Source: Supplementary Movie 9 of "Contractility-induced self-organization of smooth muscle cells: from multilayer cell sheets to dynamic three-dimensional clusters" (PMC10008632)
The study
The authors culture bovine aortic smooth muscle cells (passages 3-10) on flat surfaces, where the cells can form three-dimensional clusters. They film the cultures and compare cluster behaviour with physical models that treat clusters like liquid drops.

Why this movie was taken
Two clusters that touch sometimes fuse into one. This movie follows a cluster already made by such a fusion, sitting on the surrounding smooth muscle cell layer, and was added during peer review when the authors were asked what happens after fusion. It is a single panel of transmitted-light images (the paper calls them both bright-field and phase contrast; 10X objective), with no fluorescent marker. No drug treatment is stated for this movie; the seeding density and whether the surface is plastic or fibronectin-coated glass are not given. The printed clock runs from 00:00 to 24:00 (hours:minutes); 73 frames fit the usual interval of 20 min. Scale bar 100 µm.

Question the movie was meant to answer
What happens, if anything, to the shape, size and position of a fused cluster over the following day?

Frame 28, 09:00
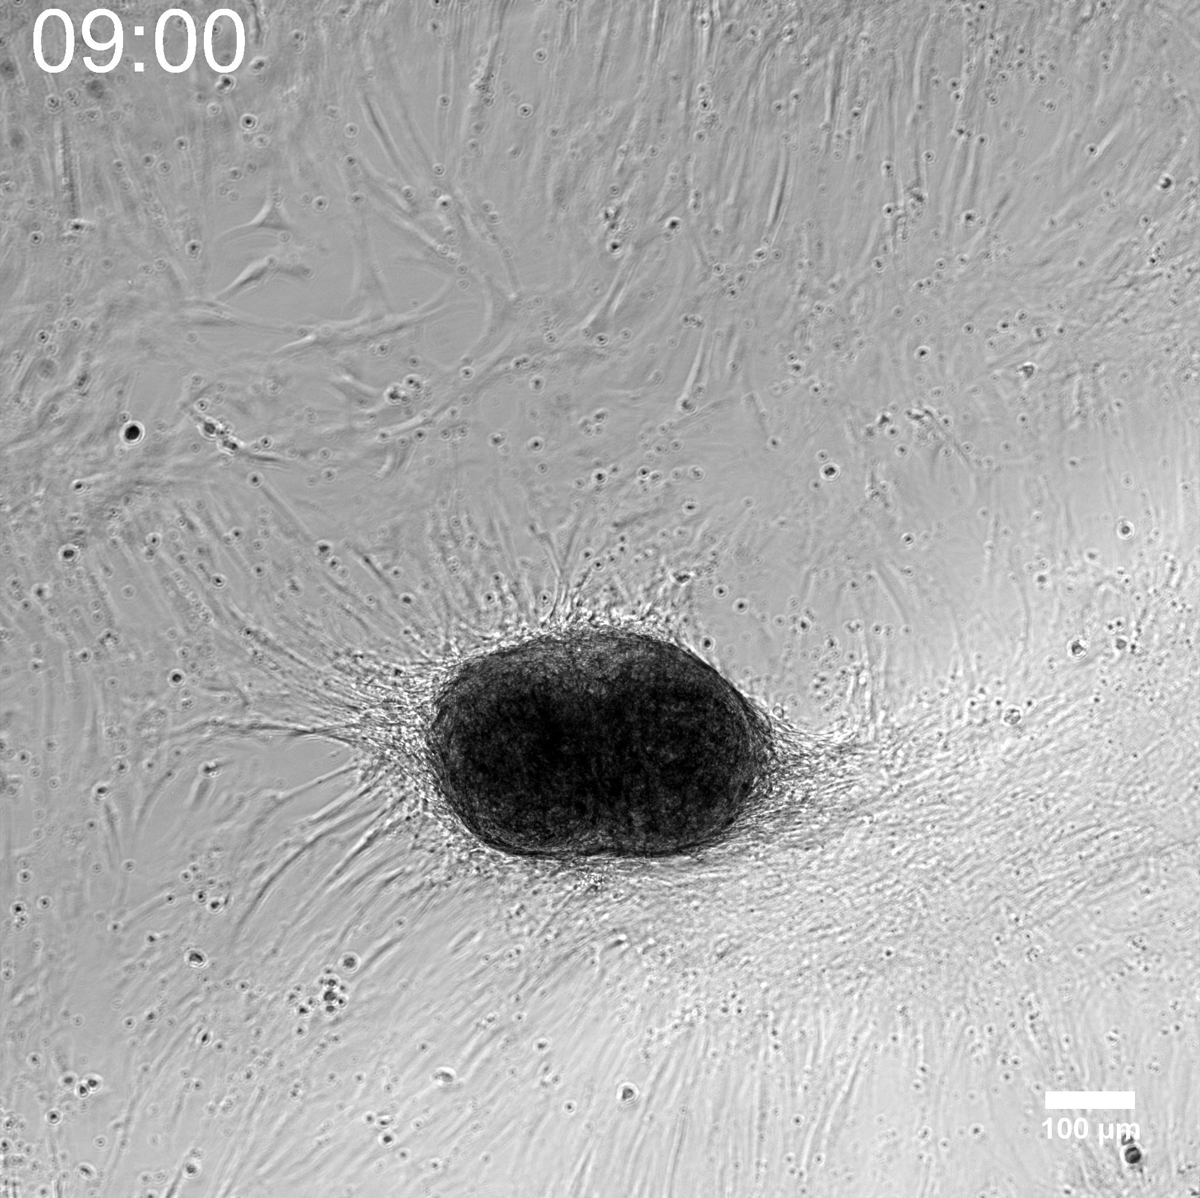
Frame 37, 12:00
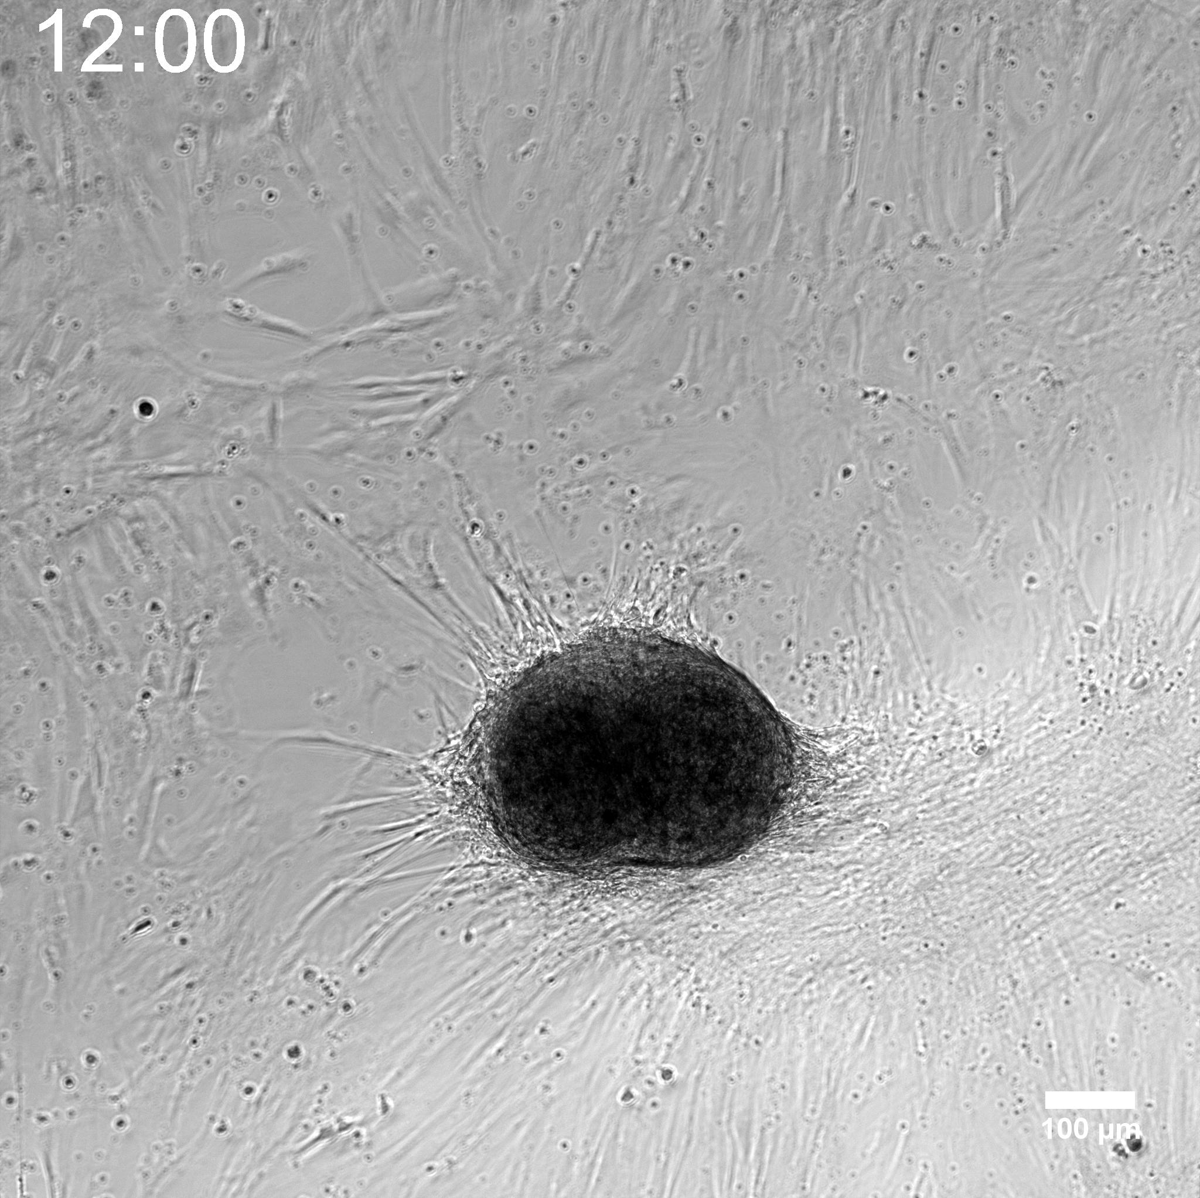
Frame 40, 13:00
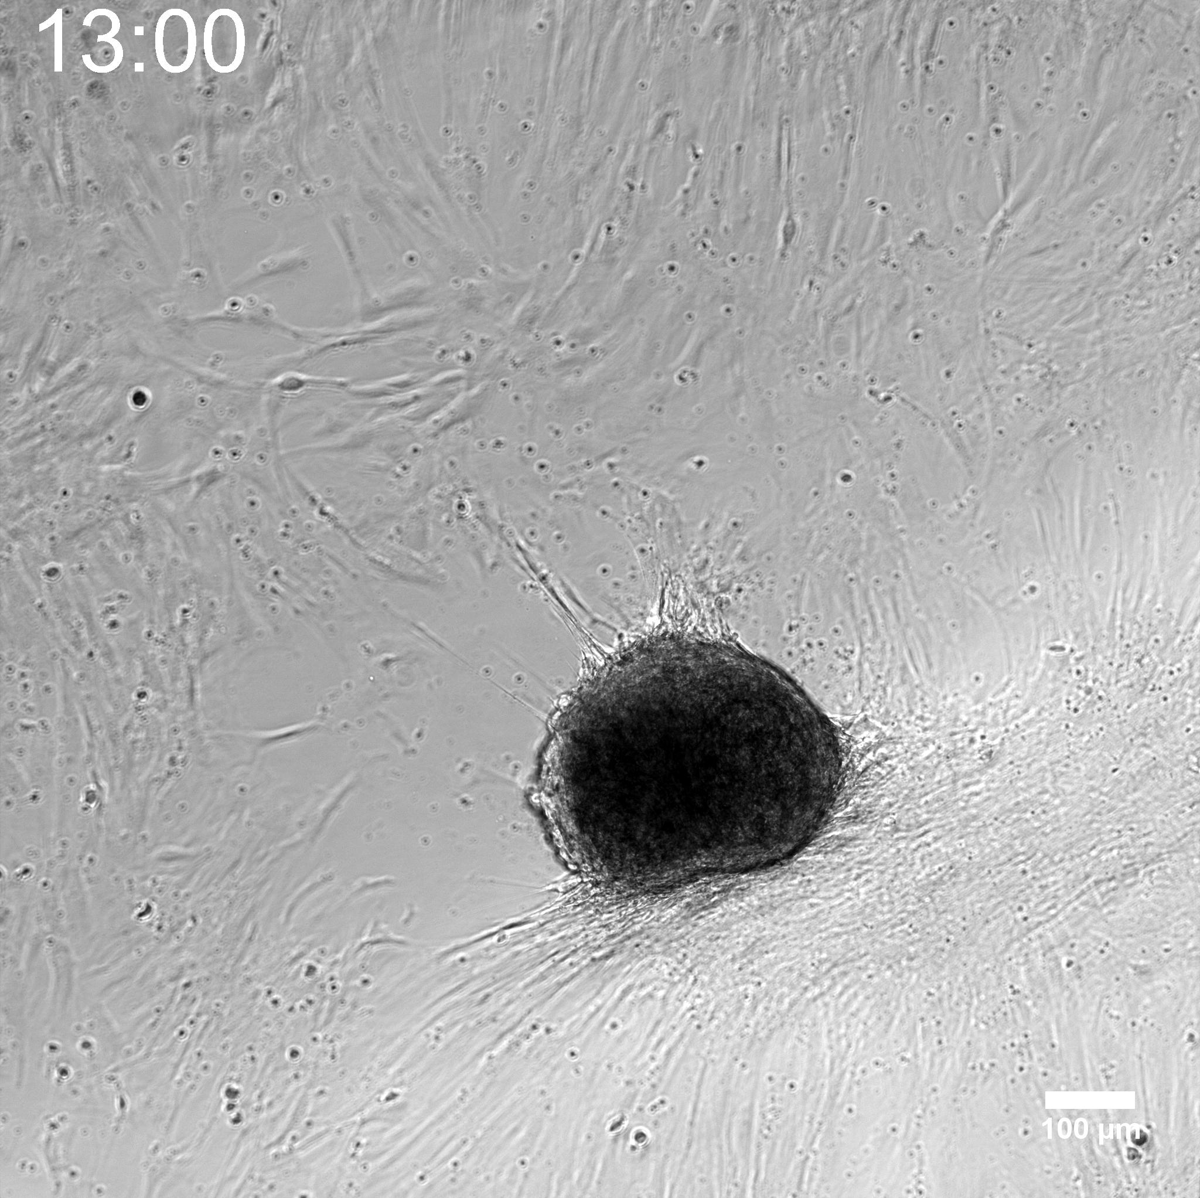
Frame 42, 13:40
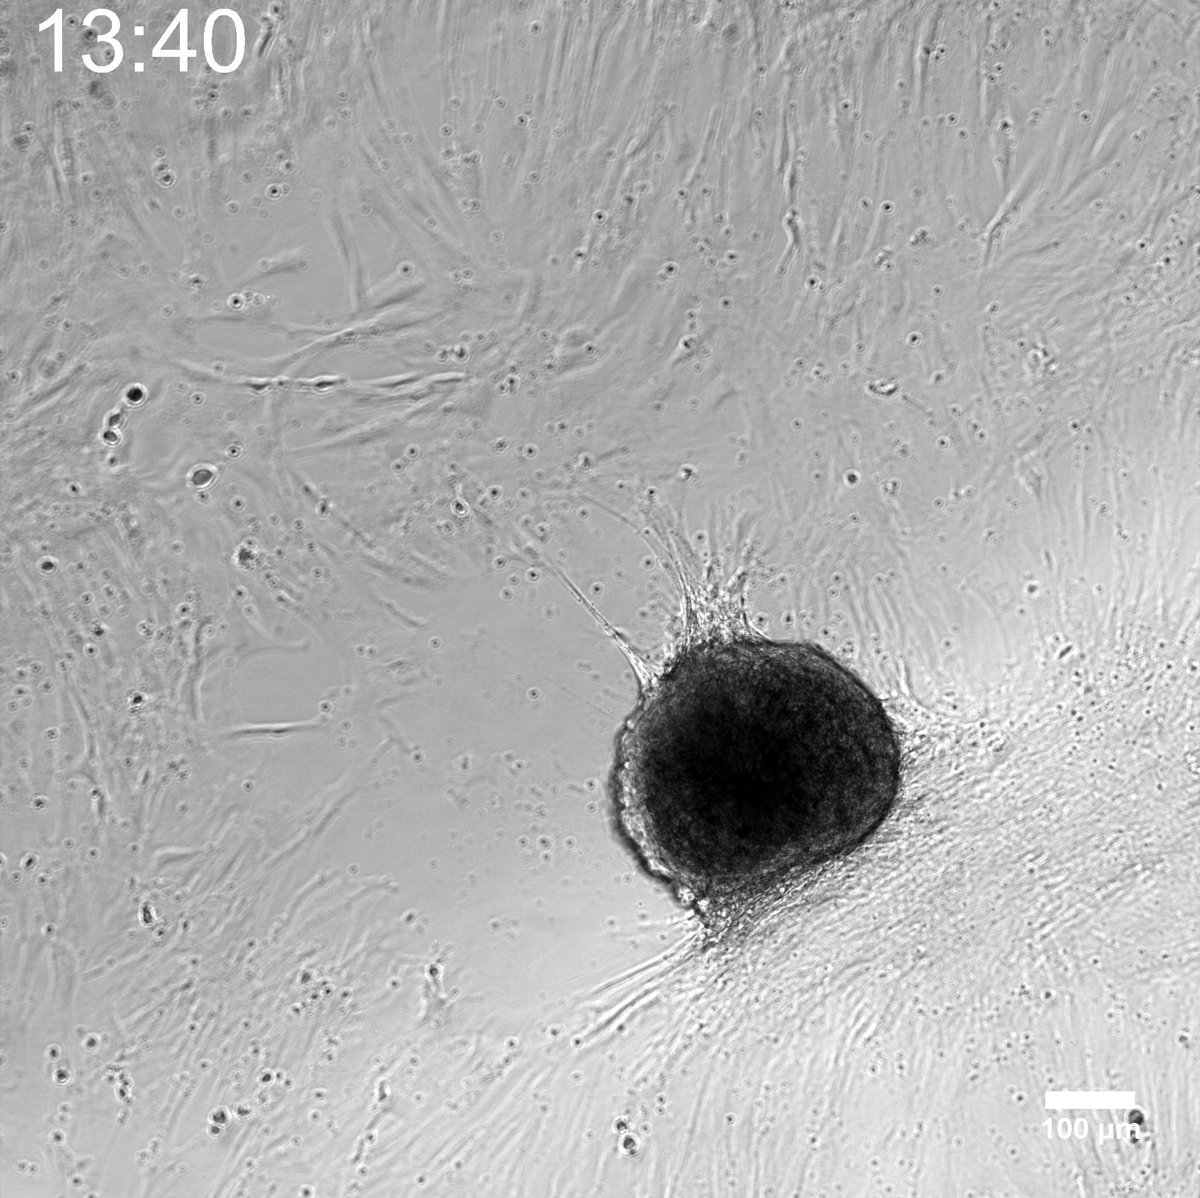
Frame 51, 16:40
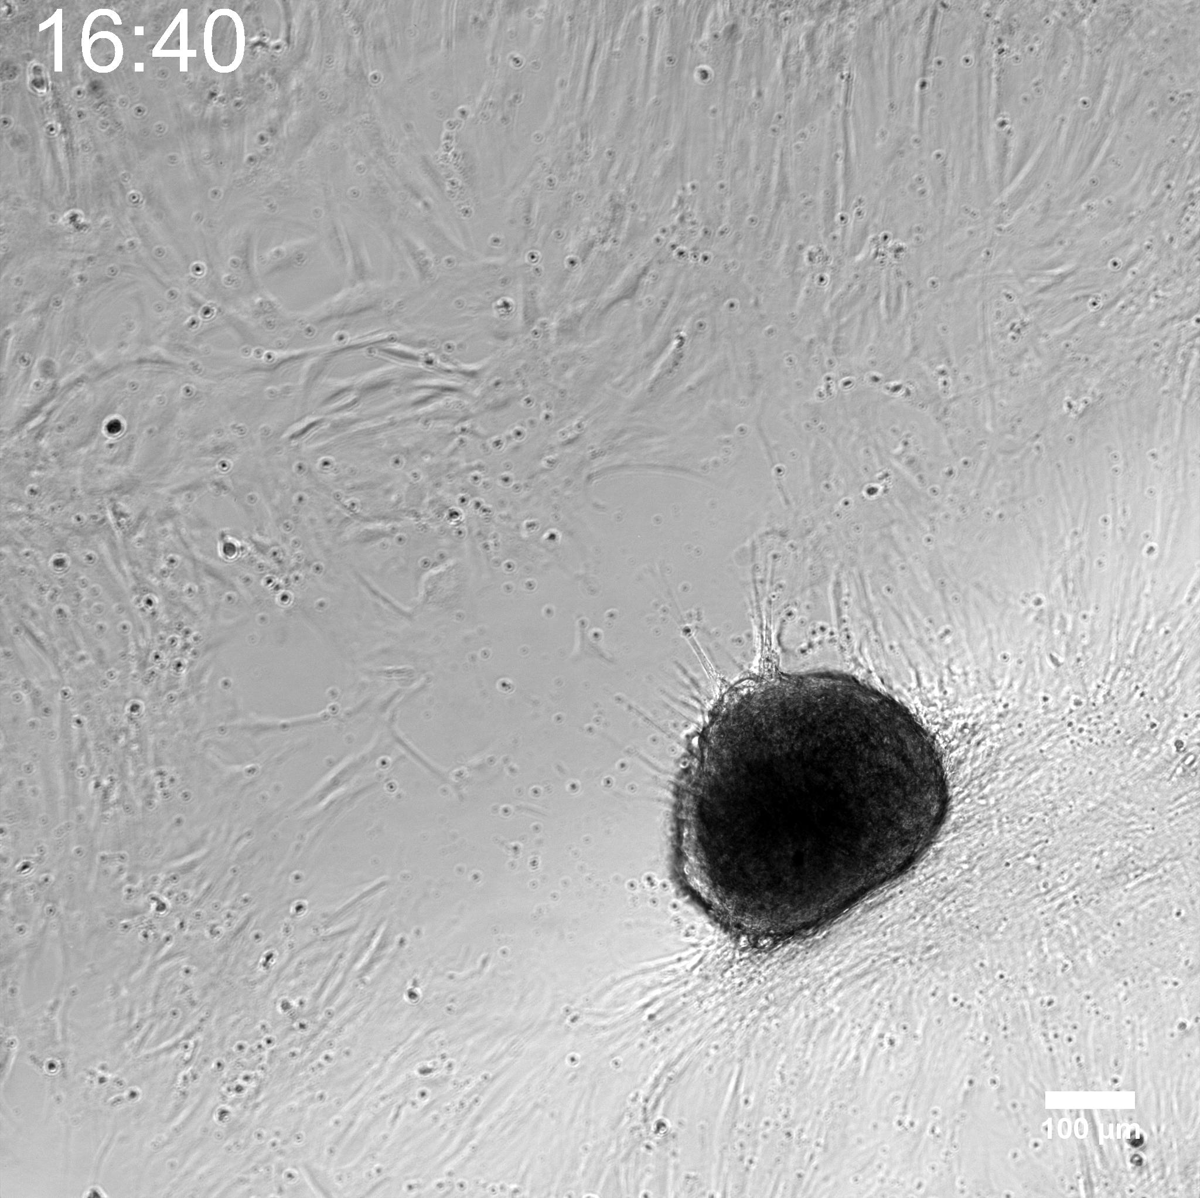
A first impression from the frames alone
The sparse-side fan fails progressively, and faster rounding, turning and travel accompany its failure. Seen: after about 11:00 bare gaps open in the fan. Most of it lets go between 12:20 and 12:40. The body shortens quickly and then slides toward the dense layer, fastest until about 13:40. Rounding accelerates while the fan is thinning, before the main release. Inference: the anchors may have held the fused body elongated, so its relaxation time would reflect tether lifetime as well as internal viscosity and surface tension, unlike a free liquid drop. The reverse order, with cluster contraction tearing the fan, also fits.

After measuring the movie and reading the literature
Fused cell cluster rounds as anchors snap
One fused clump of muscle cells rounded slowly for 11 hours while anchored, then shortened and slid several times faster, starting in the same 20-minute frame in which anchoring cells at one end gave way; whether the snapping caused the rounding was not tested.

Smooth muscle clusters sit on a cell layer, held by fans of stretched cells. This one fused cluster had a fan on its sparse side (left) and a dense layer on its right. Whether the fan's failure caused its rounding is untested: no cut or force measurement exists, and frames are 20 min apart.

What is seen: for 11 h the cluster rounded slowly, aspect ratio 1.76 to 1.53, with the left fan almost complete. Between 11:00 and 11:20 the upper-left strands vanished; in the same frame aspect ratio fell 0.070, about twelve times its usual step, and the left pole jumped 16 px. At 12:00-12:20 the lower-left fan let go, with the largest shape step one frame later. The body reached 1.08 by 13:40 and slid at up to 128 µm/h toward the dense layer. Thresholds and drift do not explain this. Small gaps open earlier than reported, and 'turning' is poorly defined in a nearly round body.

What it means is less certain. I favour release of a tug-of-war (about 55%): the anchors held part of the elongation. Several measurements speak against a simple version. A third of the excess elongation went before the first large release, including a step near 02:40 without fan loss; rightward drift quickened before the gap; circularity shows no step at 11:20. Rising pull that tears the fan off therefore remains a serious rival, and both may act together.

Repeats are few. Of three other movies with a release, only Movie 7 shows clean abrupt rounding (partner 1.21 to 1.10 in a frame), and it is the same cluster a day earlier. In Movie 4 the tail leaving the mask can create the step. In Movie 5 a flank release tripled speed without faster rounding, but a partial end release barely changed rounding either, against the idea. Faster travel on release is cleaner: Movies 5 and 7.

Afterwards aspect ratio rose again, 1.08 to 1.27, though circularity ended where it was at the minimum. Tilt cannot be excluded without depth data.

The source shows this cluster in Fig S7a and fits one rate, about 1e-8 m/s; its plots end near 12.3 h and bend below the line. My single fit of 1.1e-8 mixes 3.7e-9 before and 9e-8 during release, using a formula meant for small distortions. Fig S4 already says aggregates ball up after losing their last adhesion bundle. What is left as new is the time coupling in one fused cluster: a new case of a known kind. Fig 4 was read in text only.

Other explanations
R1. Contraction or pull from the dense layer rises first and tears the fan off (about 27%). For: the authors say anchoring cells detach when contraction overcomes adhesion; rightward drift rises about eightfold between f13-22 and f22-34, before the large gap; AR falls slightly faster in f30-34 (about 0.0075 per frame) than in f20-30 (about 0.006). Against: the step at 34->35 is far larger than this trend. It can coexist with the leading explanation: pull loads the anchors, release then frees stored shape. 
R2. Projection: the body tilts, rolls or rises (about 10% as main cause). For: projected area falls 13-14% in frames 34-42 at all thresholds; no z data. Against: the freed pole moves when gaps open. 
R3. Drop-like relaxation alone, fan loss incidental (about 5%). For: slow rounding with anchors intact. Against: 24-fold change in apparent rate and the later AR rise. 
R4. Artefact of threshold, shift or splicing (about 3%). Against: three thresholds agree, shift at most 0.5 px per frame, smooth frame differences. A pale trailing rim after release may bias AR.

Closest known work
Nearest opened: PMC10008632 (the source). Same: Fig S4 aggregate balls up after losing its last adhesion bundle; pull to the dense side; contraction detaches anchors. Left as new: the frame-by-frame coincidence of end-fan loss with a change of rounding rate in one FUSED cluster, and the later AR rise. 
PMC10165398 (opened, passages only): partial loss of adhesion triggers actomyosin-dependent rounding of single HeLa cells after enzyme treatment; same principle, different scale and trigger. 
Not opened, abstracts only: PMC7387529 (spheroid fusion beyond the liquid-drop model); PMC8478414 (radial alignment in confined fibroblasts). Oriola et al. on arrested coalescence is known to me here only through the source's discussion.

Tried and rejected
Order of events: lag 0 and its neighbours are equal within 0.01, no order claimed. Fan flow by block matching: too noisy to give a precursor. Turning: axis poorly defined near AR 1, not relied on. Movie 4 as a clean repeat: withdrawn, because tail segmentation can create the step. Movie 7 as an independent cluster: withdrawn, same cluster. A directional rule (end release rounds, flank release only moves): not kept as a claim, since the Movie 5 end release goes against it. Early Movie 5 AR dropped because the pale end is missed by the threshold. First multi-movie run printed nothing, redone as a check. Searches on dewetting, stick-slip and hill-and-valley cultures gave no close match.

